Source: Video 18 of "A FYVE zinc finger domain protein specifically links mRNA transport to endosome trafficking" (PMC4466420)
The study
The authors work with hyphae of the corn smut fungus Ustilago maydis and ask how mRNAs and their binding proteins are connected to endosomes. They compare strains with and without the gene upa1, which encodes a protein with a FYVE domain (a lipid-binding domain).

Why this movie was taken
It is the reference recording, strain AB33pab1-Gfp with upa1 intact, for comparison with the same marker in a upa1 deletion strain. Pab1, the poly(A)-binding protein, is fused to green fluorescent protein and used as a marker for mRNA. Hyphal growth was induced by changing the nitrogen source. One panel, one channel, widefield fluorescence with a 63x objective, shown inverted, so darker means more Pab1-Gfp. The movie has 150 frames, 150 ms exposure each; the printed clock runs from 0 to 22.35 s. Scale bar 10 µm. The pale gap in the hypha is not labelled, and neither is the growth direction.

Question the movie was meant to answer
How is Pab1-Gfp distributed along the hypha, and how do its signals behave over time?

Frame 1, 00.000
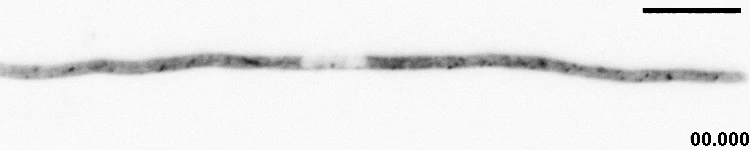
An Ustilago maydis hypha is a long, polarised cell that must distribute mRNAs and proteins over tens of micrometres. From other work, kinesin-3 and dynein shuttle early endosomes in both directions along its microtubules, and mRNAs hitchhike on them with the RNA-binding protein Rrm4 [PMC4148197]. Pab1 binds poly(A) tails, so Pab1-Gfp reports mRNPs, although a snapshot cannot separate mRNA-bound from free protein. The FYVE protein Upa1 is the candidate link to the endosomal membrane. With upa1 intact, this recording should show whether Pab1 particles travel processively; the deletion strain then tests whether that depends on Upa1.

At time zero most Pab1 forms a diffuse, uneven cytoplasmic pool, with small puncta scattered along both arms, probably mRNPs, some perhaps on endosomes. One frame cannot say which are moving. The hypha tapers to an end on one side, but that alone does not identify the growing tip.

A stretch of roughly 6.5 µm is nearly empty of Pab1 except for faint puncta. The nucleus is the leading candidate: these hyphae carry one nucleus near the cell centre [PMC4895713], and the study's other Pab1-Gfp recordings, with and without upa1, also show one Pab1-poor body in mid-cell. A large vacuole would look alike. Bleaching is unlikely; it would predict steady refilling.

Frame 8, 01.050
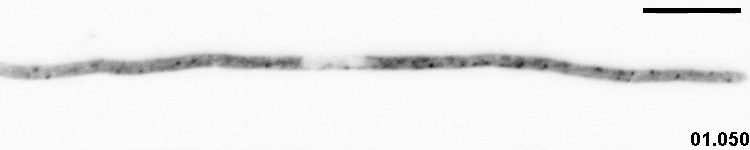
Motors are carrying Pab1 particles along this hypha in both directions, the first direct sign of active transport here. In the arm on the far side of the gap from the tapered end, one elongated Pab1 signal resolves into two puncta that part company. One runs away from the gap, about 2 µm in the second, while the other runs toward it at roughly 1.5 µm/s. A third punctum, farther from the gap, then also heads toward it. Opposing runs within a few micrometres exclude bulk cytoplasmic flow, and such steady displacement is unlike diffusion. It fits mRNPs on endosomes pulled by kinesin-3 and dynein, though neither is labelled. The initial pair could be two carriers passing or one splitting.

The gap persists. Its edge toward the tapered end softens over less than a micrometre, but diffuse Pab1 deeper inside does not rise, so nothing here suggests a bleached zone refilling. A punctum inside the gap moves about 1 µm toward the tapered end along one flank, so some cytoplasm probably continues past whatever excludes Pab1.

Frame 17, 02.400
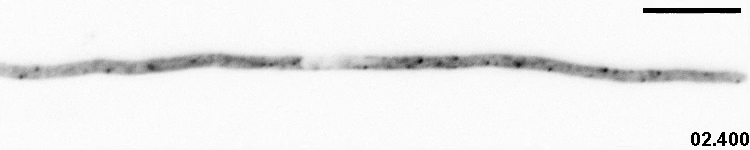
Opposing motors are now moving Pab1 particles past each other in the arm on the tapered-end side of the gap. One punctum runs along one flank of the hypha toward the gap, about 2 µm at roughly 1.7 µm/s, while a denser one runs the other way near the opposite flank at similar speed. They draw level at about 2.1 s and both continue, so these two probably use separate microtubule tracks, though neither tracks nor motors are visible.

A third punctum leaves the gap toward the tapered end, running at nearly 2 µm/s until about 1.95 s, then almost stalling at the edge. At the other, abrupt edge a fainter punctum appears at about 1.8 to 1.95 s and moves inward at close to 2 µm/s, about 1 µm by 2.4 s. Particles therefore enter and travel within the gap, and its sharp edge is not a sealed wall.

A faint haze of Pab1 rises in the middle of the gap, while the cytoplasm just outside its tapered-end edge becomes paler. That is not a front filling the gap from one side; a body that excludes Pab1 and shifts slightly would fit, though this is a guess.

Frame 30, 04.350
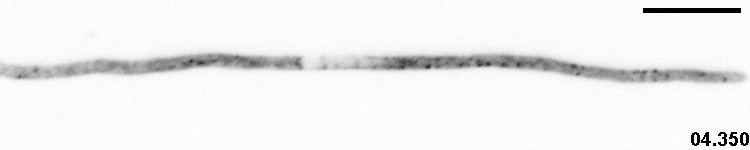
Transport is now busiest in the arm toward the tapered end, where Pab1 traffic runs both ways over the same few micrometres. A dense particle heads toward the tapered end, covering about 3 µm from 2.4 to 4.05 s (nearly 2 µm/s overall) with a near-halt between 3.0 and 3.3 s. Two fainter particles separate from its signal and run together toward the gap at a similar speed, more likely passing it than splitting off. Two others then approach from the gap side; the one on the opposite flank covers about 2 µm by 4.05 s, then stalls. Such runs and pauses suit motor-driven carriers that detach or meet obstacles, though the cause is unseen.

Inside the gap, the punctum that entered over the abrupt edge stops about 2 µm in, at about 3.0 s, and stays there. The diffuse haze in mid-gap peaks near 2.5 to 3.3 s at only about 0.4 of the level in the neighbouring cytoplasm and is already falling by 4.35 s. The gap is therefore not refilling, which argues against bleaching and for a body, probably the nucleus, that keeps most Pab1 out.

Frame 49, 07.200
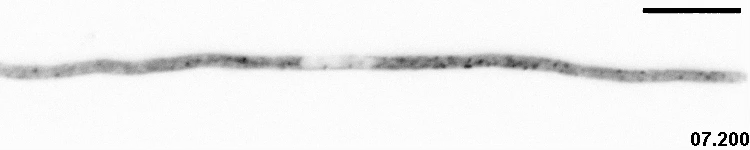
Long-range Pab1 transport continues while the gap stays open. It is about 7 µm long, slightly longer than at the start because the edge toward the tapered end has receded, and its interior holds only about 0.2 to 0.35 of the neighbouring diffuse Pab1. Free Pab1 would be expected to even out over this distance within seconds, so a large organelle, most likely the nucleus and possibly a vacuole, excludes most of it. The puncta inside, several hugging one flank and one parked there throughout, would fit carriers in thin cytoplasm around it, though no organelle is labelled.

Beyond the gap, a dense Pab1 particle runs steadily along one flank toward the tapered end, most simply the same one covering about 3 µm between 5.7 and 7.2 s, roughly 2 µm/s. Nearer that end, Pab1 signals converge into one dense spot near 5.1 s. From it, one punctum then leaves toward the gap at about 1.6 to 2 µm/s, and another runs toward the tapered end at about 2 µm/s. Opposing carriers meeting and passing would explain this, though one carrier could also split. The diffuse pool shows no matching shift, supporting motor-driven endosomal carriers rather than flow.

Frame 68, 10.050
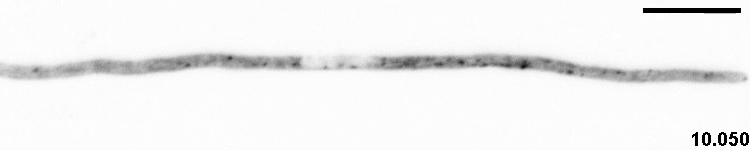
Pab1 cargo is now being carried over distances that diffusion could hardly match. The dense particle that reached mid-arm by 7.2 s most simply keeps heading toward the tapered end, covering nearly 6 µm by 10.05 s. It slows to about 1 µm/s at first, then runs at about 2 to 2.5 µm/s. If it is the same particle throughout, it has travelled roughly 9 µm since 5.7 s, although it merges with neighbouring signals near 8.7 s, so its identity is not certain. Slowing without reversing fits a carrier that briefly loses motor engagement or meets crowding, then resumes on its track; motors and tracks are unseen.

The punctum now at the extreme tapered end was delivered there: it ran in at about 2 µm/s from near the spot where signals met at 5.1 s, reached the end at about 9.0 s, and has stayed since. Motors therefore bring Pab1 right to that end of the cell.

Another punctum crosses the gap's abrupt edge near 7.65 s, reaches the parked punctum by about 8.55 s, and signal emerges beyond it toward mid-gap by 9.45 s while the parked one remains. Carriers can thus pass beside the organelle that excludes diffuse Pab1.

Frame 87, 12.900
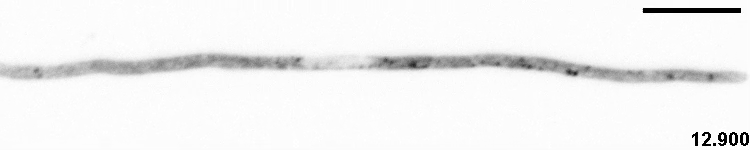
Motors keep carrying the dense Pab1 cargo toward the tapered end, but in run-pause-run fashion. It moves at about 2 µm/s until 10.95 s, slows to below 1 µm/s until about 12.0 s, then runs at 2 to 2.5 µm/s again, covering about 5 µm in all.

The slowdown coincides with an encounter. A fainter particle running toward the gap at roughly 1.7 µm/s reaches the dense one near 11.4 s. By 12.15 s a punctum has left on the gap side and runs on at about 2 µm/s, so most simply the oncoming carrier passed through. Two puncta about 0.6 µm apart continue toward the tapered end; the second may be a trailing carrier that caught up or a resolved part of the original cargo. Crowding on a shared track might explain the pause, but tracks are unseen.

The punctum at the extreme tapered end leaves after about 10.5 s and runs back toward the gap, roughly 2.5 µm by 12.75 s, briefly overlapping another particle. Turnaround there fits other work, in which dynein gathers at apical microtubule plus ends and picks up arriving endosomes [PMC4148197], although this end is not proven to be the growing one.

A further punctum enters the gap near 10.6 s and travels almost 6 µm through it by 12.9 s. It overlaps the parked punctum on the way, and none is parked there afterwards, so their identities may have exchanged.

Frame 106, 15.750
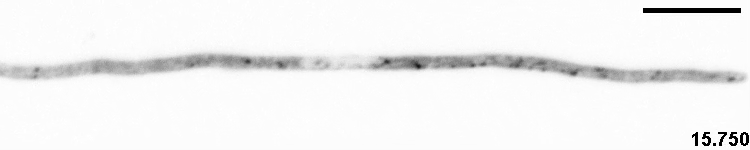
The dense Pab1 cargo's journey toward the tapered end stops here, and part of it turns back. Its two puncta travel on together for about 1.5 µm, at 1.6 to 1.8 µm/s, until 13.8 s. They then merge into one compact signal that barely moves until 14.4 s. By 14.85 to 15.15 s this signal separates into two: one punctum runs back toward the gap, reaching about 2 µm/s by 15.75 s, and the other creeps on toward the tapered end. No oncoming particle is seen arriving on that flank, so a real reversal is the simplest reading. A second particle on the opposite flank also turns back, about 3 µm farther on, near 14.4 s. In other work, U. maydis endosomes turn by picking up dynein or by hopping between antiparallel microtubules [PMC4148197]; this movie cannot tell which.

Another punctum, seen separately behind the pair at 13.35 s, moves toward the gap at roughly 1.3 µm/s and nearly stops by about 14.4 s.

A separate carrier nears the extreme tapered end by 15.75 s, having run steadily at about 2 µm/s since about 7.65 s. At the gap, a punctum leaves over the abrupt edge near 13.5 s and runs some 6 µm into the far arm, so the organelle excludes diffuse Pab1 without blocking traffic.

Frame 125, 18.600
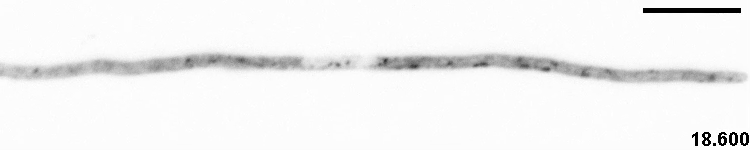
Motors here carry a second dense Pab1 cargo past oncoming traffic without an obvious stop. Starting about 4 to 5 µm from the gap, in the arm toward the tapered end, it covers roughly 6 µm toward that end by 18.6 s, averaging about 2 µm/s.

Fainter particles run the other way at similar speed. One overlaps the dense cargo near 17.1 s and a second near 17.7 s, and most simply both emerge on the gap side and continue. The dense signal then stays stretched over about 1.2 µm, more than motion during one exposure would give, so several carriers may travel together. Close encounters therefore need not stall a carrier, which weakens crowding as the cause of the earlier pause. Meanwhile the cargo that turned back by 15.75 s keeps running toward the gap, nearly 5 µm at about 1.6 µm/s, so its reversal is lasting and not a brief backward slip.

The carrier approaching the extreme tapered end reaches it at about 16.2 to 16.4 s, leaves again by about 17.1 s, and has run almost 3 µm back by 18.6 s. Delivery there is thus followed within about a second by return. The gap persists, with puncta along one flank.

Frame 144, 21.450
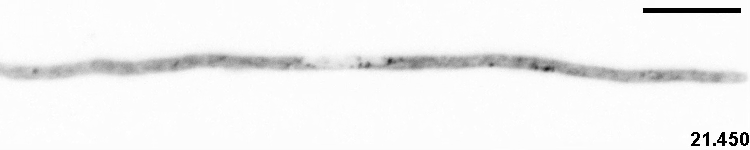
Motors keep the second dense Pab1 cargo moving toward the tapered end, and its stretched signal resolves by 19.05 to 19.35 s into two puncta 0.7 to 1 µm apart, supporting carriers travelling together. They run at roughly 2 µm/s, and the leader covers about 4 µm by 20.55 s. From about 19.5 s an oncoming signal, most simply the cargo that turned back earlier, overlaps the pair; a punctum then continues toward the gap at about 1.7 µm/s. Passing is the simplest reading, though the overlap hides identities.

Farther along, another dense Pab1 signal advances until about 19.5 s, then nearly halts as a punctum from the tapered-end side joins it at about 19.8 s. From about 20.7 s this cluster spreads and fades, with faint signal leaving both ways. The dense signal seen by 21.3 to 21.45 s, about 1.2 µm nearer the gap, is most simply the pair's leader arriving there. Local clustering can therefore arise from converging traffic and dissolve again within about a second, without fixed anchoring.

Inside the gap, puncta from both sides stall together midway near 19 to 19.8 s, then separate toward its two edges. The diffuse pool has still not filled it, favouring exclusion by an organelle.

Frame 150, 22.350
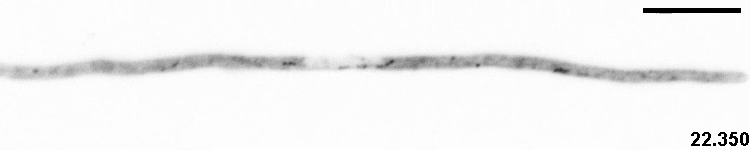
Motors now bring Pab1 carriers together as the recording ends. The leading dense signal moves toward the tapered end at about 1 µm/s, speeding up after 21.75 s, while a smaller punctum behind it holds just over 2 µm/s. Their spacing shrinks from about 1.3 µm to roughly half a micrometre, forming one elongated cluster that is still moving. Carriers with different speeds can therefore bunch without being anchored. Nearer the gap, another punctum runs the opposite way at about 1.5 µm/s.

Puncta at the gap's abrupt edge are followed by elongated signal up to almost 2 µm into the far arm, most simply because particles again left the gap there. The gap itself persists, still favouring an organelle, probably the nucleus.

Overall, with upa1 intact, Pab1 combines a diffuse pool, a few puncta that stay in place for many seconds, and particles running both ways at about 1.5 to 2.5 µm/s, as expected for endosome-borne mRNPs. Whether this needs Upa1 must come from the deletion strain.

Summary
The hypha holds Pab1 in three forms: a diffuse cytoplasmic pool, a few puncta that stay in place, and particles that motors probably carry along microtubules. In other work, kinesin-3 and dynein move early endosomes bearing Rrm4 and mRNAs; none of these is labelled here. By 1.05 s particles were running in opposite directions within a few micrometres, and by 2.1 s two passed each other. Most runs were at about 1.5 to 2.5 µm/s, with slower stretches and pauses. One dense cargo, if it was the same particle throughout, travelled roughly 9 µm toward the tapered end between 5.7 and 10.05 s. It slowed near 11 to 12 s while an oncoming carrier passed, and stopped near 14 s, where part of it turned and ran back toward the gap. Another carrier ran about 18 µm, from about 7.65 s, to reach the tapered end near 16.3 s. A second dense cargo passed oncoming traffic, covering about 6 µm between 15.75 and 18.6 s, and by 22.35 s carriers of unequal speed had bunched. Particles reached the extreme tapered end and turned back within about 1 to 1.5 s. The Pab1-poor gap never refilled: a faint haze in its middle peaked near 2.5 to 3.3 s, while particles crossed its edges from about 1.8 s onward.

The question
The movie answers this clearly for Pab1-Gfp itself. Pab1 lies along the whole hypha as an uneven diffuse pool with scattered puncta, except in the persistent gap (0, 10.05 and 22.35 s). Many puncta move directionally both ways, with pauses and reversals, while a few stay in place. The frames from 0 to 1.05 s show opposing runs, those from 5.7 to 10.05 s a long run, those from 13.8 to 18.6 s a reversal, and those from 15.75 to 18.6 s passing traffic. Bulk flow and diffusion do not explain this. The movie answers only partly for mRNA transport, because it labels neither mRNA nor endosomes. It cannot show Upa1 dependence alone; the study's companion recording without upa1 shows almost no long directional Pab1 tracks, though in a differently shaped, bipolar cell.

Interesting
1. Particles enter, cross and leave the gap while diffuse Pab1 stays low, and they often follow one flank. The nucleus, which lies near the cell centre in these hyphae [PMC4895713], may leave a thin cytoplasmic corridor containing microtubules; a vacuole is the alternative. I am moderately confident, since the study's other Pab1-Gfp recordings also show a Pab1-poor body in mid-cell. Nuclear and vacuolar markers imaged with tubulin would test it.

2. Carriers sometimes travel in pairs, about 0.6 µm apart near 12 s and about 1 µm apart near 19 s, yet the first pair separated in opposite directions near 15 s. Sharing a track therefore seems more likely than a stable physical link. Confidence is moderate for pairing and low for its cause. Faster two-colour imaging of Pab1 and endosomes could test whether pairs keep their spacing beyond chance.

3. Particles arriving at the extreme tapered end turn back: one reached it at about 9.0 s and left after 10.5 s, another reached it near 16.3 s and left by 17.1 s. Dynein waiting at microtubule plus ends, known from other work in this fungus [PMC4148197], could reload arriving endosomes. Confidence is fairly high for the turnaround and low for its mechanism. Labelling dynein together with Pab1 at this end would test it.

